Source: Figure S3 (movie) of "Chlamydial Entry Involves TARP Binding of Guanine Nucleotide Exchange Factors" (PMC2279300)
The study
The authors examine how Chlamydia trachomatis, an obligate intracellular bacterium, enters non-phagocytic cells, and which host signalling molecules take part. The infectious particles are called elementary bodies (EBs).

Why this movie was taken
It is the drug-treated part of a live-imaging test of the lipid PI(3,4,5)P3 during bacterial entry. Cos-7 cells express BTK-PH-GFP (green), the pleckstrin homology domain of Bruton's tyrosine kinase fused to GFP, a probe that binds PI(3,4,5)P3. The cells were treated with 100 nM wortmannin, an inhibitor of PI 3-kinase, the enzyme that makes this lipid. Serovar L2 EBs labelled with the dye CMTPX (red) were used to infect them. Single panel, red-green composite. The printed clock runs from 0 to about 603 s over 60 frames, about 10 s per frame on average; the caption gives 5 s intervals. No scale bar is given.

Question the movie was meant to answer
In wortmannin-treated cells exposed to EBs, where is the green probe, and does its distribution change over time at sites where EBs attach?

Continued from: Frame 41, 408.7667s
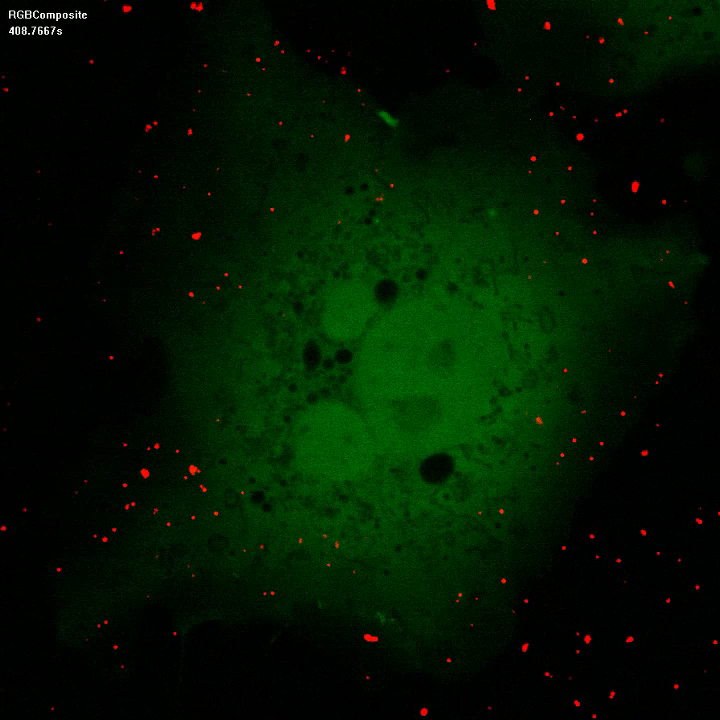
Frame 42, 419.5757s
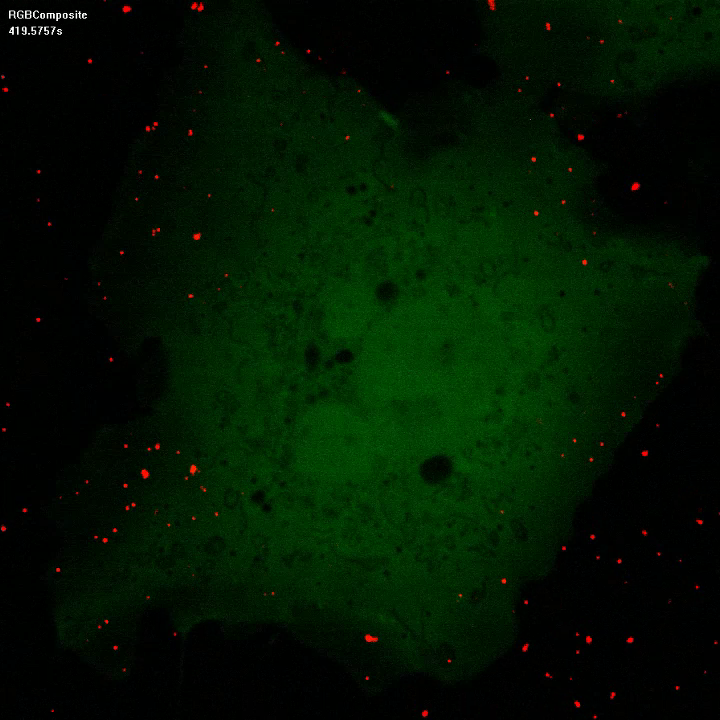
The cell still makes no detectable PI(3,4,5)P3 under its EBs, and its thin margin now gives one of the clearest tests so far. BTK-PH-GFP runs evenly out to a sharply defined edge, with no rim and no bright spot at in-focus EBs. The long-held upper-left clump, in place for over five and a half minutes, remains negative, as expected with PI 3-kinase blocked. The clump left of the lower-left group has held over the lamella for about 40 s; it too lacks probe.

Focus has dropped close to the coverslip: EBs on bare substrate left of the cell brighten, while the nuclear borders, nucleoli and upper-margin patch fade. EBs right of and below the nucleus almost vanish along with the upper cell, so this is not evidence of uptake. Threadlike organelles, probably mitochondria, emerge even near the lower margin.

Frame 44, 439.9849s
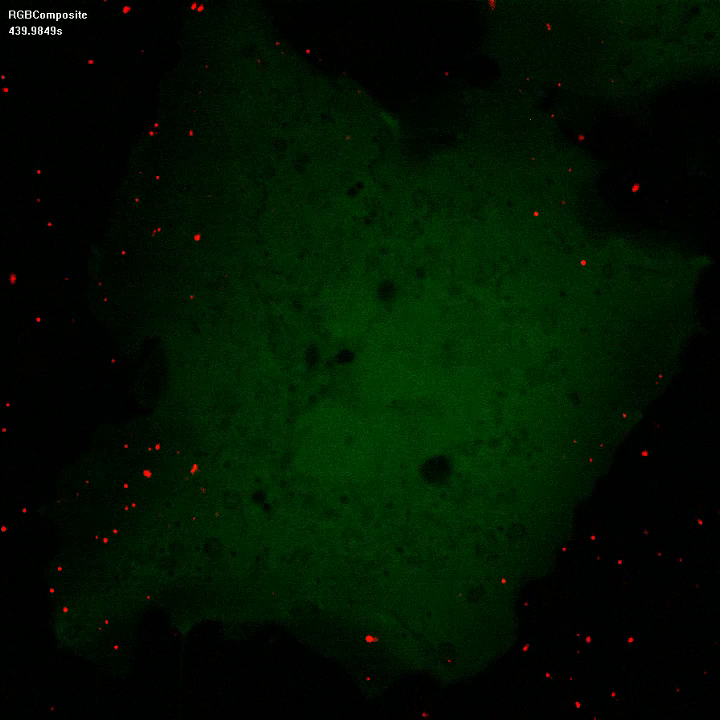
The cell still makes no detectable PI(3,4,5)P3 under its EBs, and its BTK-PH-GFP stays diffuse. The upper-left clump has now held for almost six minutes, and the one left of the lower-left group for about a minute. Neither gains a bright spot, as expected with PI 3-kinase blocked.

Two EBs appear at the lower-left margin by 429 s and hold for at least 10 s without recruiting probe, too brief to exclude a later response. A clump at the left margin at 429 s is gone by 440 s, when a similar one lies off the cell; it either drifted away or a second clump landed, so firm attachment is unlikely.

After 429 s, probe signal falls in this cell and its neighbour, and many EBs and mitochondria-like organelles fade. Focus has probably sunk further toward the coverslip, making this a weaker test. Two small vacuoles above the nucleus, clearly apart at 409 s, have come into contact by 440 s. They are still two rounded bodies, so this is docking and not yet fusion.

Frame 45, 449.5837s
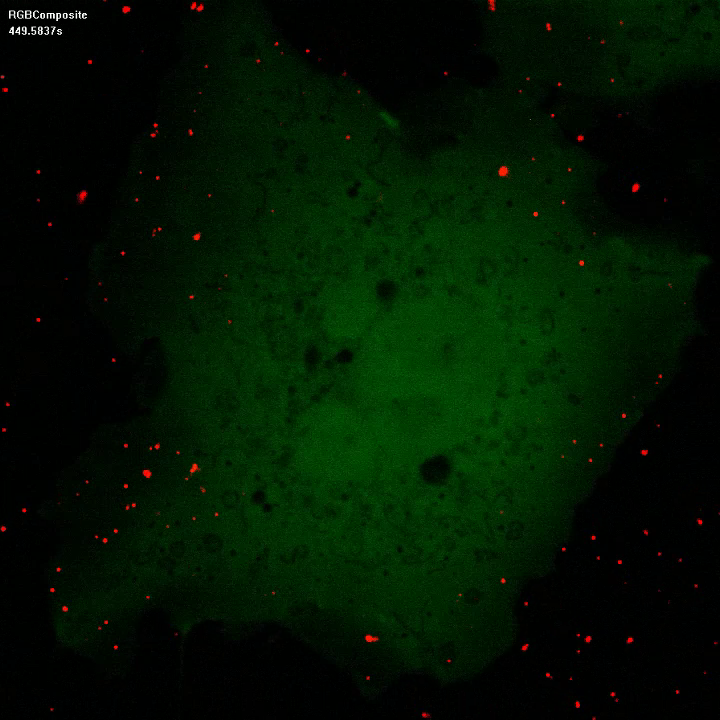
The cell still makes no visible PI(3,4,5)P3 under its EBs, and renewed contrast makes this a better test than the last frame. BTK-PH-GFP brightens in this cell and its neighbour while mitochondria-like organelles and many small EBs sharpen. Focus has therefore probably risen slightly from the coverslip, so the earlier dimming was mainly focus and most of the extra EBs are refocused rather than new.

The long-held upper-left clump has now stayed for just over six minutes, and the two EBs at the lower-left margin for about 20 s, all without a bright probe spot, as expected with PI 3-kinase blocked.

A large EB clump has newly settled over the upper right of the cell; it has no probe spot, but is too recent to judge. The off-cell clump beyond the left margin is gone and one appears higher up, either the same clump drifting or another landing.

The two small vacuoles above the nucleus now look as if they are merging: the upper one has shrunk to a bud on the lower, which is larger than before. Endosomal vacuoles fuse in this way, though a change in height could add to the effect.

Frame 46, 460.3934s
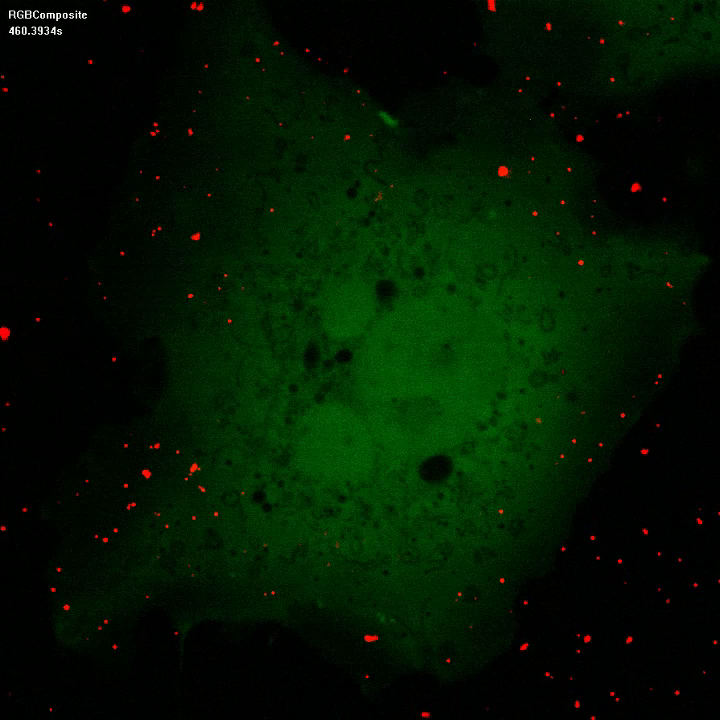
The cell still makes no visible PI(3,4,5)P3 under its EBs, and a higher focal plane brings some EBs around its thick centre back into the test. The nuclear borders, nucleoli and smaller nuclear bodies sharpen while the thin left margin dims a little, so focus has risen and the probe has not left the edge. EBs above, right of and below the nucleus emerge or strengthen with the upper cell, so most are probably refocused rather than newly landed. None has a BTK-PH-GFP spot.

The large clump over the upper right has held for about 10 s without recruiting probe, still too brief to exclude a later response. The long-held upper-left clump also remains negative after more than six minutes, as expected with PI 3-kinase blocked, and its surroundings are still bright enough for the test to count.

The off-cell clump near the upper left has gone, so it was probably never firmly attached. The upper-margin patch brightens with focus and still carries no EB. The smaller of the two joined vacuoles above the nucleus shrinks further against the larger one, continuing the apparent merger.

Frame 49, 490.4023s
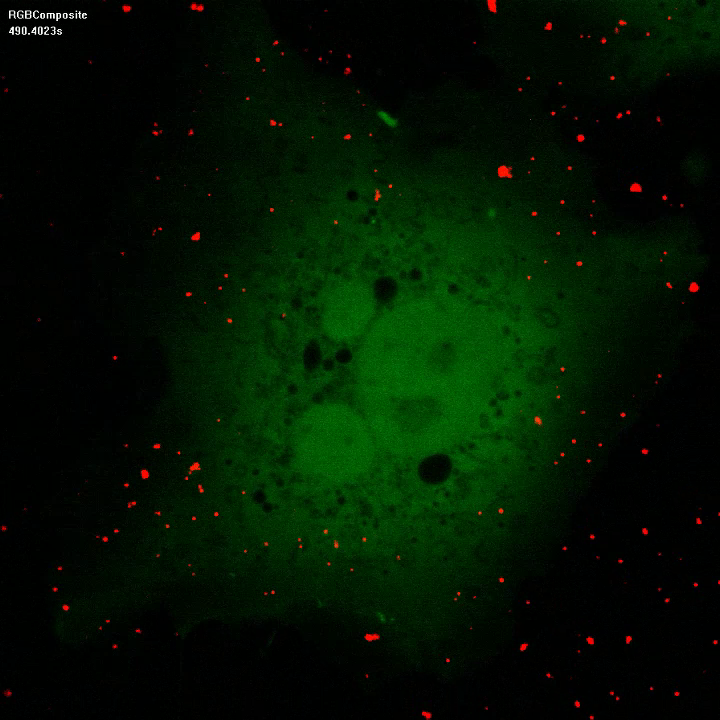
The cell still makes no detectable PI(3,4,5)P3 beneath its EBs, and the rising focal plane now tests those on its thick centre. The nuclear borders and nucleoli sharpen while the margin fades, most clearly after 480 s and also in the neighbouring cell, so probe has not left the periphery. EBs above, right of and below the nucleus strengthen gradually at fixed positions, so most are refocused, not newly landed. As they sharpen, their CMTPX signal rises without a bright BTK-PH-GFP spot, as expected with PI 3-kinase blocked. For the clump right of the nucleus, this now covers about two minutes of contact.

The large upper-right clump has held for about 40 s without recruiting probe; its outline becomes more lobed, perhaps through focus or another EB joining. The upper-left clump has stayed nearly seven minutes, but its dimmer surroundings make this a weaker test. A clump reaches the right margin by 480 s, too recently to exclude a later response.

The two joined vacuoles above the nucleus are a single rounder one by 490 s, with about the summed area of the pair at 409 s. They have therefore probably fused. The tiny probe-rich spot beside the small vacuoles below it comes back into view with the higher plane, as it did at 225, 266 and 379 s; it carries no EB and is probably fixed to that vacuole group.

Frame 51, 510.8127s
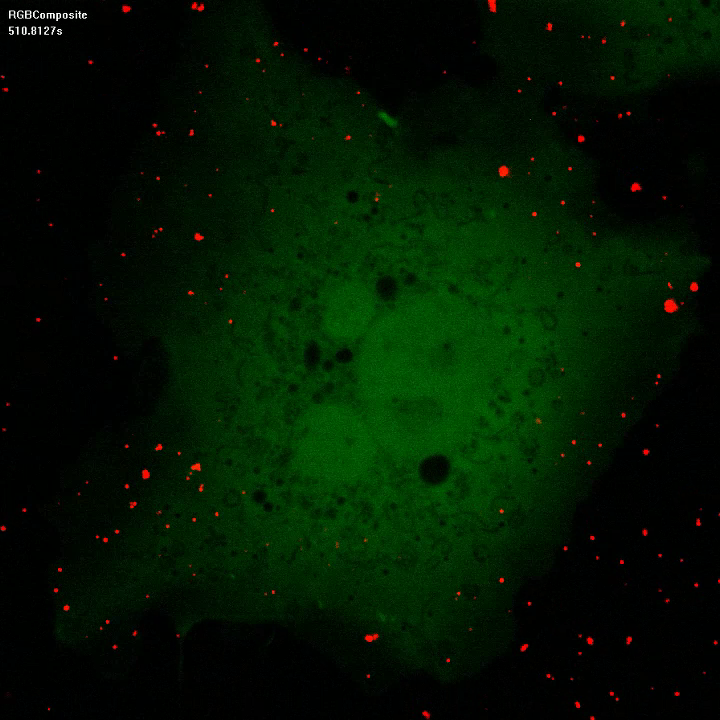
The cell still makes no detectable PI(3,4,5)P3 beneath its EBs, and its thin margin returns to the test by 511 s. BTK-PH-GFP lies smoothly around the long-held upper-left clump, now in place for over seven minutes, and around the large upper-right clump, held for about a minute. Neither has a bright spot, as expected with PI 3-kinase blocked.

Focus rises slightly at 501 s, then drops: the margin and mitochondria-like organelles emerge while nucleoli and nuclear borders soften. EBs right of, above and below the nucleus fade without first gaining probe, so their loss is not evidence of uptake. The tiny spot among the vacuoles fades with the same drop, confirming that it lies high in the cell. A small probe-bright body shows in the gap beyond the upper margin at 501 s only; it is off this cell and without an EB, so it is probably a drifting fragment.

The right-margin clump has stayed for about 30 s without recruiting probe. A larger clump appears beside it by 511 s, perhaps the blurred one seen higher up at 501 s, still settling; it is too recent to judge.

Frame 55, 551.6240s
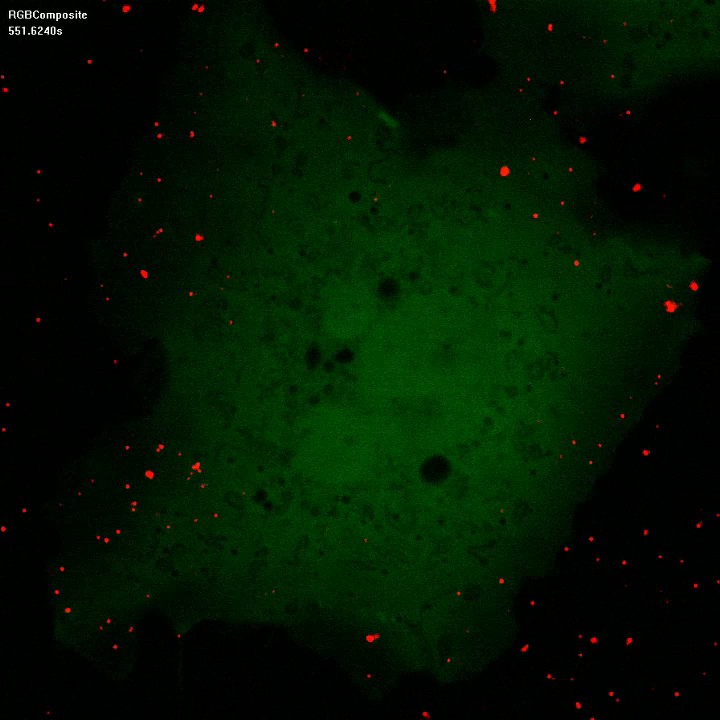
The cell still makes no detectable PI(3,4,5)P3 beneath its EBs, including at clumps that were too recent to judge earlier. The larger right-margin clump has kept its place for about 40 s, so it now looks settled, and its smaller neighbour has held for about 70 s. A new clump reaches the thin left lamella by 521 s and stays for at least 30 s. BTK-PH-GFP forms no ring or patch at any of them, nor at the upper-right clump after about 100 s or the upper-left one after nearly eight minutes, as expected with PI 3-kinase blocked.

Focus rises slightly at 521 s, then drops, mostly after 542 s. The margin becomes distinct again while the nuclear borders soften and the EBs right of and below the nucleus fade. These EBs gained no probe while visible, and their fading with the upper cell is not evidence of uptake. The upper-margin patch dims too, again fitting a raised fold.

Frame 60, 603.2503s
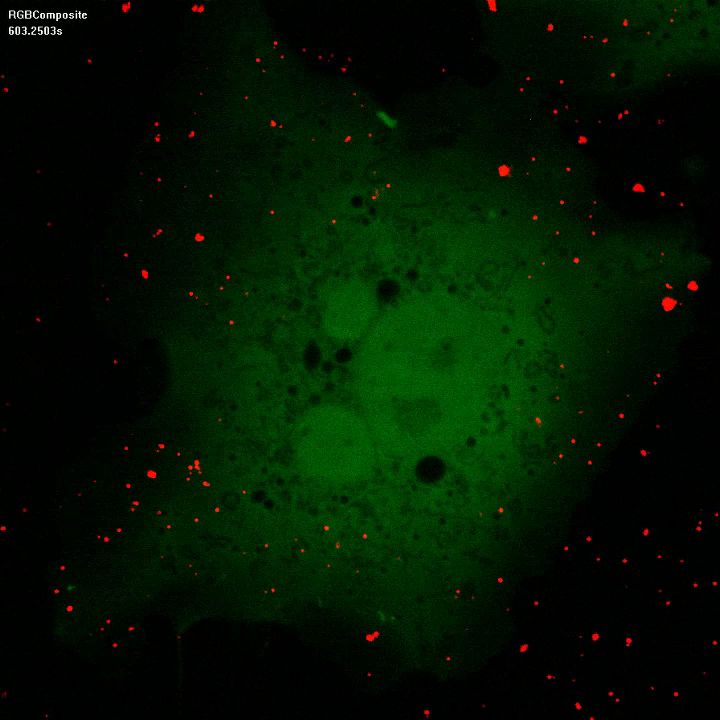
The cell ends the movie without clear PI(3,4,5)P3 build-up under its EBs. BTK-PH-GFP stays diffuse in cytoplasm and nucleus, with no bright spot at the upper-right clump after about two and a half minutes, the right-margin pair after 90 s to two minutes, or the left-lamella clump after about 80 s. The upper-left clump has held for over eight and a half minutes, and its surroundings still carry enough probe to judge.

Focus rises, mostly after 592 s: nuclear borders and nucleoli sharpen while the margin fades somewhat. EBs right of and below the nucleus return, again without recruiting probe, so their earlier fading was not uptake; a few among them or beyond the upper margin may be new. A tiny probe-rich spot at the lower-left margin, seen only at 603 s, lies near EBs but not on one, so it is not clear recruitment.

The comparison comes from the untreated companion movie, where over the same ten minutes and a similar EB load the cell makes dozens of short-lived bright probe spots, mostly at EBs. Their near absence here supports a need for PI 3-kinase activity, with the limit of one cell per condition. It does not show that entry fails: in later work wortmannin slowed EB uptake in live imaging without lowering overall invasion [PMC11164928].

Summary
Chlamydia EBs settle onto host cells and can signal for uptake. If PI 3-kinase makes PI(3,4,5)P3 beneath them, BTK-PH-GFP should move from the cytosol to the membrane there. In this wortmannin-treated Cos-7 cell, the probe is soluble at 0 s, filling the cytoplasm and nucleus without a continuous membrane rim; an untreated cell also starts without a rim. EBs first appear at about 40–50 s, reach roughly ten in the field by 82 s and about forty by 143 s, and keep arriving. Many hold their positions, while some clumps drift away, so contact is not always firm. One clump over the thin left side stays from about 82 s to 603 s, another over the lower left from 256 s, one right of the nucleus from about 368 s, and later clumps at the upper right and right margin hold for about 1.5–2.5 minutes. None gains a bright probe spot. Repeated fading of the margin and reappearance of EBs near the nucleus (266, 379 and 490 s, for example) follow focal plane and reveal neither probe translocation nor uptake. The cell probably keeps local PI(3,4,5)P3 below detection because its kinase is inhibited.

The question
BTK-PH-GFP stays diffuse in cytoplasm and nucleus, excluded from vacuoles and probable mitochondria, and shows no clear change where EBs attach. The untreated companion movie shows that the assay can detect a response: its cell makes about a hundred short-lived bright probe spots, roughly three-quarters of them close to EBs, most lasting up to about 30 s. Measured the same way, about 6% of EB sightings over the untreated cell carry a strong local probe excess, against two out of some 3,200 here. Both of those are one EB beside the lower-left vacuoles at 286–297 s, weak and not convincing. The thin margin is best tested at 318, 420 and 450 s, and EBs around the nucleus at 266, 379 and 490 s. Recruitment briefer than the 10 s between frames, or out of focus, could be missed. With one cell per condition the comparison supports, but does not prove, that wortmannin causes the absence. The movie does not show whether EBs entered. In later work, wortmannin slowed EB uptake in live imaging but did not lower overall invasion [PMC11164928], so loss of the lipid signal need not mean loss of entry.

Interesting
First, the cell contains large probe-free vacuoles that the untreated cell lacks, and they change shape during the movie. One left of the nucleus loses about two-thirds of its area at 246–266 s, and two small ones above the nucleus touch at about 440 s and are a single vacuole by 490 s, probably by fusion. Swollen endosomes are a plausible result of Vps34 inhibition, which starves PIKfyve of its substrate; loss of PIKfyve activity enlarges late endosomes [PMC8816382]. The events are fairly certain, the cause is not. Comparing untreated, class I-selective and Vps34-selective inhibitor treatments with Rab5 and LAMP1 markers would test this.

Second, a few probe-rich structures occur without an EB on them: a short patch at the upper margin, a tiny spot that stays with a vacuole above the nucleus, and single-frame bright bodies at 11, 32, 52, 62 and 501 s, the first four around or before the earliest EBs. A raised fold is moderately likely for the patch and drifting fragments for the brief bodies; residual PI(3,4,5)P3 is possible. A lipid-binding-dead PH mutant (R28C), a membrane dye and z-stacks would separate thickness from lipid binding.

Third, two smooth probe-filled bodies beside the large nucleus sharpen whenever the nuclear borders do (266 and 603 s). They are probably nuclear lobes or extra nuclei, with no evidence linking them to infection or to the drug; the untreated cell has two nuclei as well. I am fairly confident that they are nuclear, less so that they are separate. DNA and lamin staining with z-stacks, in treated and untreated cells, would resolve this.

